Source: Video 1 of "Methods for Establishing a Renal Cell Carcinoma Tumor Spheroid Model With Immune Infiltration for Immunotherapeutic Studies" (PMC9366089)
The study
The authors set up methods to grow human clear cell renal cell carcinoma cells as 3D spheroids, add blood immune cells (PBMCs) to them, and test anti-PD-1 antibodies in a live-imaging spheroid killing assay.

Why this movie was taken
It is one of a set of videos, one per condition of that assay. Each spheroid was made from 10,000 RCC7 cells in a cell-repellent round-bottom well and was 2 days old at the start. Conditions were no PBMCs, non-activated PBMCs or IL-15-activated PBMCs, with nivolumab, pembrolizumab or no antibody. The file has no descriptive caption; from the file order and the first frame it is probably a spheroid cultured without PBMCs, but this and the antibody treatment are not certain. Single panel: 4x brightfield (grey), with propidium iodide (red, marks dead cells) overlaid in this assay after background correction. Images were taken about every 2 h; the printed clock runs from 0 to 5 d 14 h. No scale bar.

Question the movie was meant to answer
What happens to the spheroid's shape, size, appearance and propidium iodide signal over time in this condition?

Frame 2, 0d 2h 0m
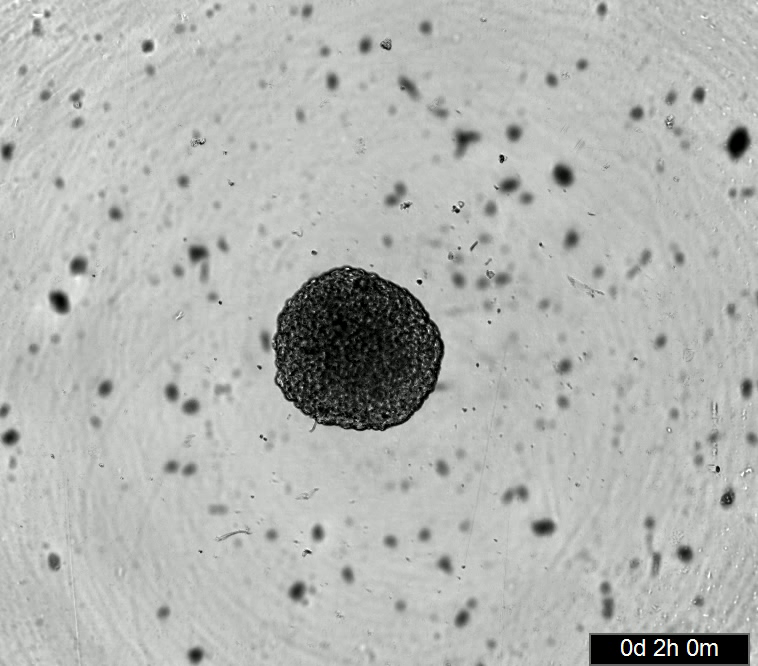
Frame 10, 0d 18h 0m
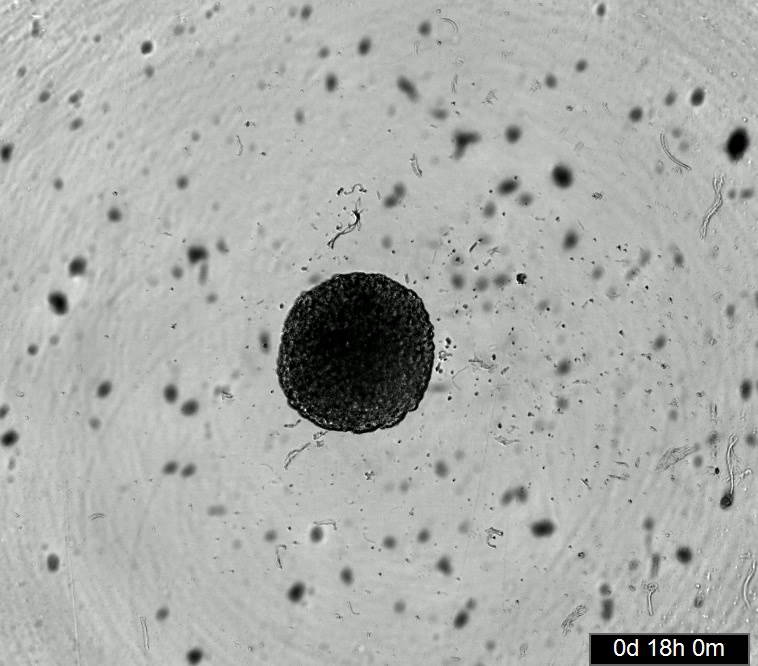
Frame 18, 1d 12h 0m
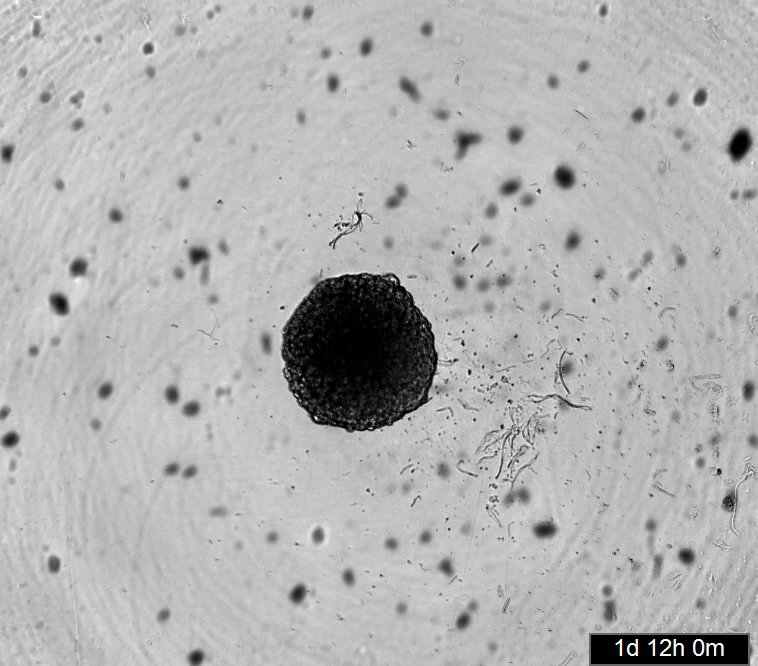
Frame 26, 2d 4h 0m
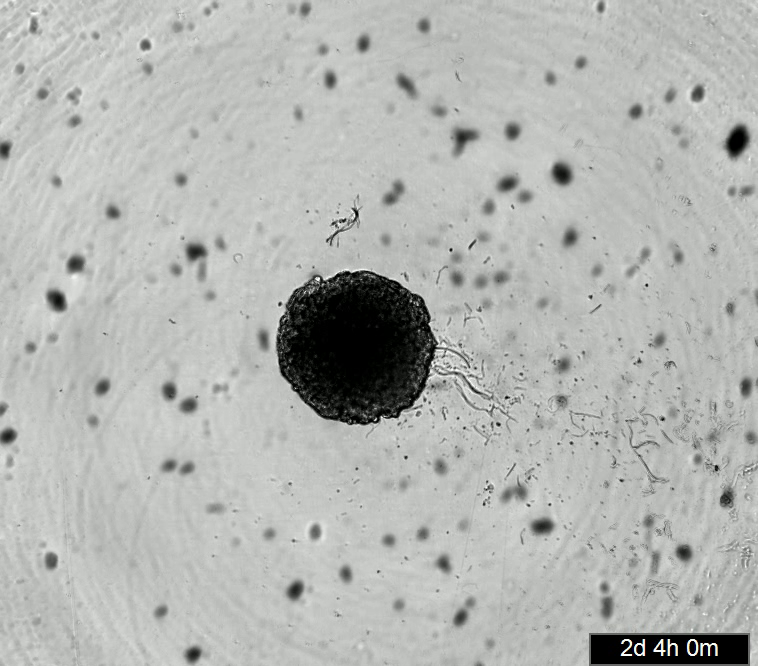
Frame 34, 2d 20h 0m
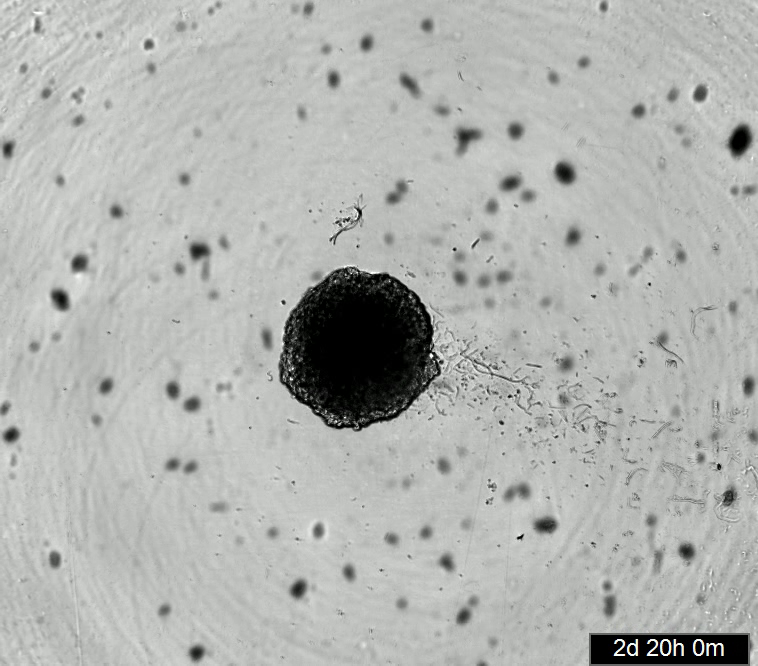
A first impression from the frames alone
The spheroid rocks to and fro as one body for more than five days. Seen: rim pattern, outline corners and later propidium iodide spots turn together by up to about 50 degrees between images, with pauses and reversals, while fixed well marks do not turn. Established: some epithelial cell groups and spheroids rotate by coordinated rim-cell crawling, often in a sustained direction. Inference: frequent reversals, an ultra-low-grip well and strands that do not always move with the tissue leave two options, weak collective traction that keeps changing direction or passive nudging by convection and plate movement. If active, it shows coordinated motility in a renal carcinoma spheroid supposed to lack a substrate. It also means rim events in this assay cannot be followed by position alone.

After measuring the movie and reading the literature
Unattached kidney-tumour spheroids turn irregularly in their wells
In 3 of 3 kidney-cancer spheroids filmed without immune cells in non-stick wells, the spheroid turned about the viewing axis by up to 42-74 degrees between images while the well marks stayed still, and these movies cannot tell whether the cells drive it or the loose spheroid is being nudged.

The tests that would show the cause, such as fixed spheroids, inhibitors or beads filmed every few minutes, are not in this dataset. The turning itself is well supported.

The Video 1 spheroid turns about the viewing axis, back and forth. Rim matching gives 56 usable steps, 34 of them over 5 degrees, with a median of 8.8 and a maximum of 55. Two single steps reproduce the directly measured two-frame angle within 1 degree. Well marks do not turn. Tissue from about half the radius outwards turns with the rim in 27 to 29 of 29 large turns, and embedded dead-cell spots agree apart from one likely mispairing; the black core cannot be read. Net rotation over days is not recoverable.

It occurs in 3 of 3 opened wells without immune cells, reaching 42 degrees in Video 4 and 74 in Video 7. In the 2 testable wells where immune cells bed the spheroid in, dead-cell texture turns no more than 5 degrees per step, though slow shifts up to 9.5 degrees appear over four frames in Video 5. The same measurement recovered every imposed test rotation. Those wells also differ by immune attack, and some red cells may be dead immune cells.

The cause is open. Against simple nudging, the wells do not turn together, consecutive turns keep their sense in 37 of 55 cases, mainly because of Video 7, and debris beside the Video 4 spheroid stays put through 12 of 27 large turns, although it may be stuck to the floor. For nudging, direction in Video 1 is at chance, and in Video 7 larger turns go with debris reshuffling and larger shifts of the spheroid; that link is weak in Video 1 and absent in Video 4. An unanchored ball on a repellent floor should need little torque to spin, which is inference. I put passive turning at about 50% and active traction by cells at about 35%. Apparent slip of rim over core came from saturated black centres.

The source text found by keyword, Figure 6 and the supplements do not mention turning; Figure 6A appears to show this very well. Rotation of unattached embryos and organoids during live imaging is already described, as is rotation of intestinal organoids in matrix. What remains new is a measured series from three carcinoma spheroids, with a practical warning: in such wells rim events or dead-cell spots cannot be followed by position unless rotation is removed first.

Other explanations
1. Weak, direction-changing active traction by rim cells, or cells pulling on attached strands: about 35%. For: unsynchronised wells, runs in one sense (37/55 pooled, mainly Video 7), debris static beside a turning spheroid, and rotation of organoids in matrix is known. Against: repellent surface, no slip between readable layers, chance reversals in Video 1. No test of activity possible.
2. Shared plate or stage motion: about 4%. No synchrony. At the field jump 54-55, probably a reseated plate, Video 1 turned about -4 deg (corr 0.20) and Video 4 42 deg (corr 0.18); both matches are weak.
3. Imaging or registration artefact: <1%, excluded by closure, null, well marks and PI spots.
4. Rim crawling over a stationary core: about 2%. Inner and outer bands differed by over 3 deg in 37/62 steps in Video 4, 24/54 in Video 7 and 5/57 in Video 1, but the Video 4 inner band is saturated black and its textured bands agree (25/27 at 0.62-0.74 R; Video 7 24/27). Core motion in Videos 4 and 7 stays unread.
5. Debris torque or contact-patch remodelling: about 8%, not testable at 2 h.

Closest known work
Nearest: PMC10107647 (opened): says tissues not adhering to a substrate, such as embryos and organoids, can be 3D rotated in the medium during live imaging, hampering tracking. Same: unattached tissue turning between images. Left as new: only the carcinoma spheroid in a U-bottom well and the angle series from three wells.
PMC6514079 (opened): most chicken intestinal organoids that do not migrate far rotate in Matrigel, seen as collective migration; cites rotating epithelial spheroids. Differs: matrix, normal epithelium.
PMC4686989 (opened): models confined coherent angular motion and cites rotating mammary acini; not free spheroids.
PMC10419262 (opened): DU 145 satellite spheroids drift and fuse in concave agarose wells; no rotation passage returned.
PMC9943890 (opening only): rotation of T84 colonies on a substrate.
PMC12859480 (opening only): corrects well rotation and displacement in organoid time courses.

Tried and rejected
Rim sliding over a static core: unsupported, the mismatch comes from saturated black cores. Bulk swirl carrying debris and spheroid together: debris angle does not follow spheroid angle (r -0.31, 0.10, -0.12). Synchronous plate motion: not the main driver. Pure random nudging: does not fit the pooled sign persistence. Calming with time as a general feature: seen in Video 1 (SD 26, 11, 10) but not Video 4 (14, 18, 12). Net rotation over days: not recoverable. Brightfield stillness in Videos 2 and 5 only shows the static PBMC bed, so PI texture was used; that method recovered imposed turns of -25 and +20 deg in 34/34 and 24/24 cases, and all 17 and 12 real pairs exceeded the mirror null. PI there may include dead PBMCs lying still.

